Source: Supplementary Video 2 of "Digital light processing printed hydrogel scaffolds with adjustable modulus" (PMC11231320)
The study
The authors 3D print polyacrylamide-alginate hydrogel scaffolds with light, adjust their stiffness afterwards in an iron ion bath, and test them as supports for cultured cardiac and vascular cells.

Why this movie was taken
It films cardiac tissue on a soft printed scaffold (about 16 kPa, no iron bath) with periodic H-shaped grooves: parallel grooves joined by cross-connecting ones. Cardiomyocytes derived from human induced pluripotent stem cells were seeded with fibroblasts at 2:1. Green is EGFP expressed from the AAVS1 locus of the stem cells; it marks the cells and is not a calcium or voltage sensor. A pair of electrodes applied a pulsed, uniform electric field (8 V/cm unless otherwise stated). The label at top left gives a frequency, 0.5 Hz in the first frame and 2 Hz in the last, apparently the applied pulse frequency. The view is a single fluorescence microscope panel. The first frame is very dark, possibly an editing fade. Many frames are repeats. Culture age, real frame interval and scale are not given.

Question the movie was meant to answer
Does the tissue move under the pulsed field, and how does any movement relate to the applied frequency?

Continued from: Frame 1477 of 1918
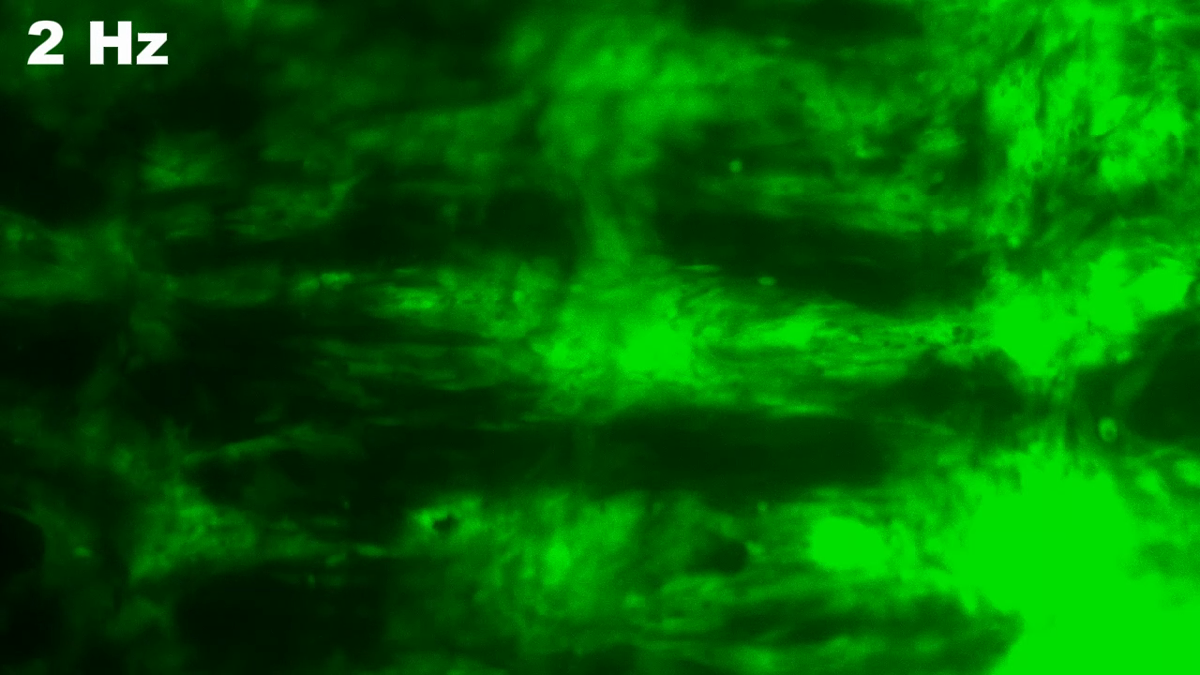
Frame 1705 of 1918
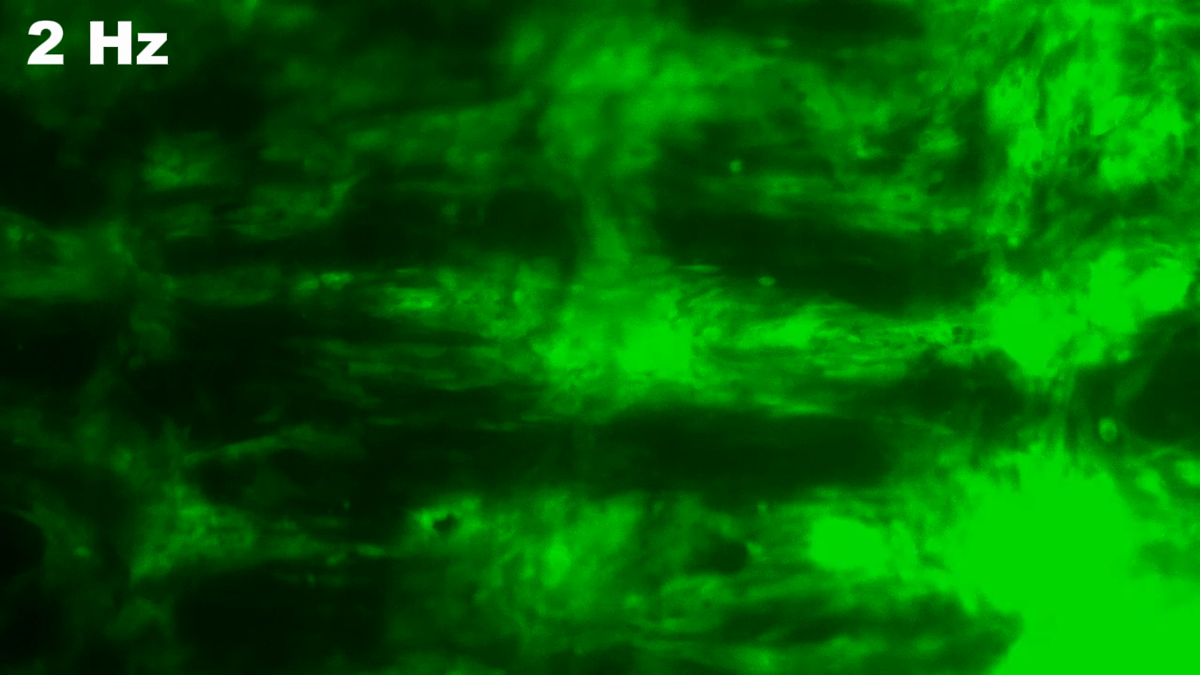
The muscle sheet now beats at half the labelled rate. Eight beats follow one another about 30 frames apart, the same spacing as under the 1 Hz label, while a 2 Hz pulse train should give one every 15. The cells therefore answer every second pulse, if the label gives the pulse rate, and between beats the strands lie flat at rest with no small intermediate twitch at the skipped pulse.

The simplest explanation is refractoriness: the pulse 0.5 s after a beat finds too many sodium channels still inactivated, and the next one succeeds. Failure of calcium release after a successful action potential would look the same, because EGFP shows only movement. A spontaneous 1 Hz rhythm is less likely, because these cells added no beats of their own between pulses at 0.5 Hz. In other work, engineered tissues from such cells followed field pacing to about 3.3 Hz (PMC7381987), while larger ones managed only about 0.8 to 1.3 Hz (PMC10215511), so a limit between 1.5 and 2 Hz is plausible.

The middle strand's excursion is back near its 1 Hz size, as expected when each beat has a full second to recover. The slight final dimming includes the saturated masses, so it is not a cell response.

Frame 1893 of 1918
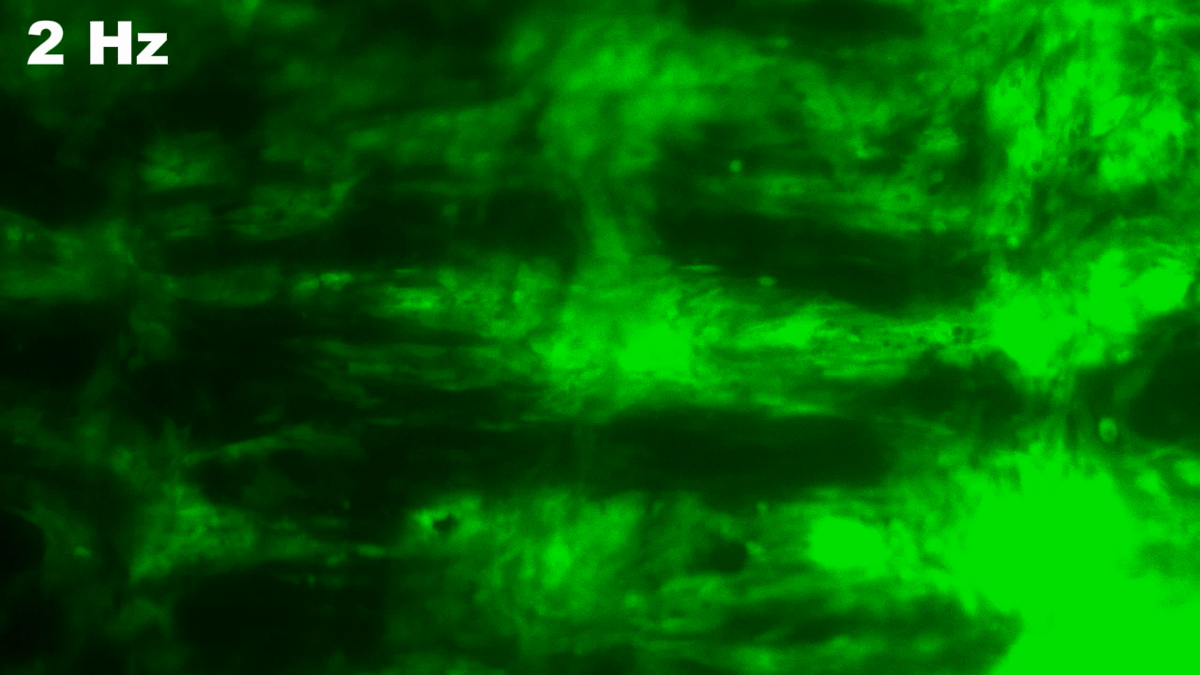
The muscle sheet keeps its half-rate rhythm to the end of the stretch: six more beats, about 30 frames apart, under the 2 Hz label, and it rests in the last frame. Two-to-one capture is therefore stable and not a passing adjustment to the new rate. The skipped pulses give the cells a full second per beat, and the strands make large, even excursions with a flat rest between them.

All the strands whose movement can be followed skip together. The limit is thus shared across the network and not confined to one slow patch, which fits cells joined by gap junctions or cells with similar recovery times. Were some strands able to follow every pulse, they should show a beat at the skipped pulses, and none does.

No resting shortening builds up, so the skipped pulses, probably arriving in refractory tissue, add no visible calcium load. The small brightness changes include the saturated masses and do not follow the beats.

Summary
Stem-cell-derived cardiomyocytes and fibroblasts form a beating muscle network in the grooves of a soft gel. EGFP-marked streaks run along the strands, and tissue bridges link neighbouring strands at probable cross-grooves. In cardiomyocytes generally, a sufficient pulse triggers an action potential, calcium release and myosin-driven shortening; calcium removal then lets the cell relax. EGFP reports only the resulting movement here, not voltage or calcium.

The labels step through 0.5 Hz (frames 93 to about 545), 1 Hz (549 to about 1001), 1.5 Hz (1005 to about 1457) and 2 Hz (about 1465–1893), over the same tissue. Each beat is tiny, at most about a thousandth of the view's width, but regular. Tissue gathers toward the dense centre of the middle strand and toward the lower dense mass, then recoils. The shortest stretch measured, from that centre to the paired dark holes, shortens by roughly half a percent. The strands return to rest between beats at every rate, with no contracture. Brightness changes are unrelated to the beats and reflect editing or imaging.

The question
Yes, the tissue moves, and its rhythm follows the applied frequency up to a limit. Beats come about 60 frames apart at 0.5 Hz, 30 at 1 Hz and 20 at 1.5 Hz, one per labelled cycle if playback is 30 frames per second. At 2 Hz they come 30 frames apart, not 15, so the tissue beats at 1 Hz and answers every second pulse. The ratios do not depend on the playback rate. Absence of extra beats at 0.5 Hz argues against a spontaneous 1 Hz rhythm. Pulse times are not shown, so capture is inferred from rhythm; one tissue and one field strength leave the limit, between 1.5 and 2 Hz, specific to this case.

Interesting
1. Half-rate beating at 2 Hz probably reflects refractoriness. The halving is clear (frames 1477–1893); the mechanism is not, since failed calcium release would look the same. Published limits for similar tissues range from about 1 to above 3 Hz (PMC10215511, PMC7381987). Voltage and calcium imaging, finer rate steps between 1.5 and 2 Hz and a field-strength series would separate failed excitation from failed release or weak pulses.

2. Shortening falls as beats quicken. The network's displacement is about a third smaller at 1.5 Hz than at 0.5 Hz, and recovers when skipped pulses return it to one beat per second. This fits limited calcium reloading, as force falls with rate in related tissues (PMC7381987). I am fairly sure of the fall and only guess its cause. Calcium imaging with force measurement would test it.

3. The streaks between the two dense masses seem to be pulled more than they pull. Both ends move toward the lower mass in each beat, the lower end further, so the bridge lengthens slightly instead of drawing the strands together. I am moderately sure, because saturation hides the mass interiors. Lower-exposure imaging, sarcomere staining and cutting the bridge would show whether it is passive.

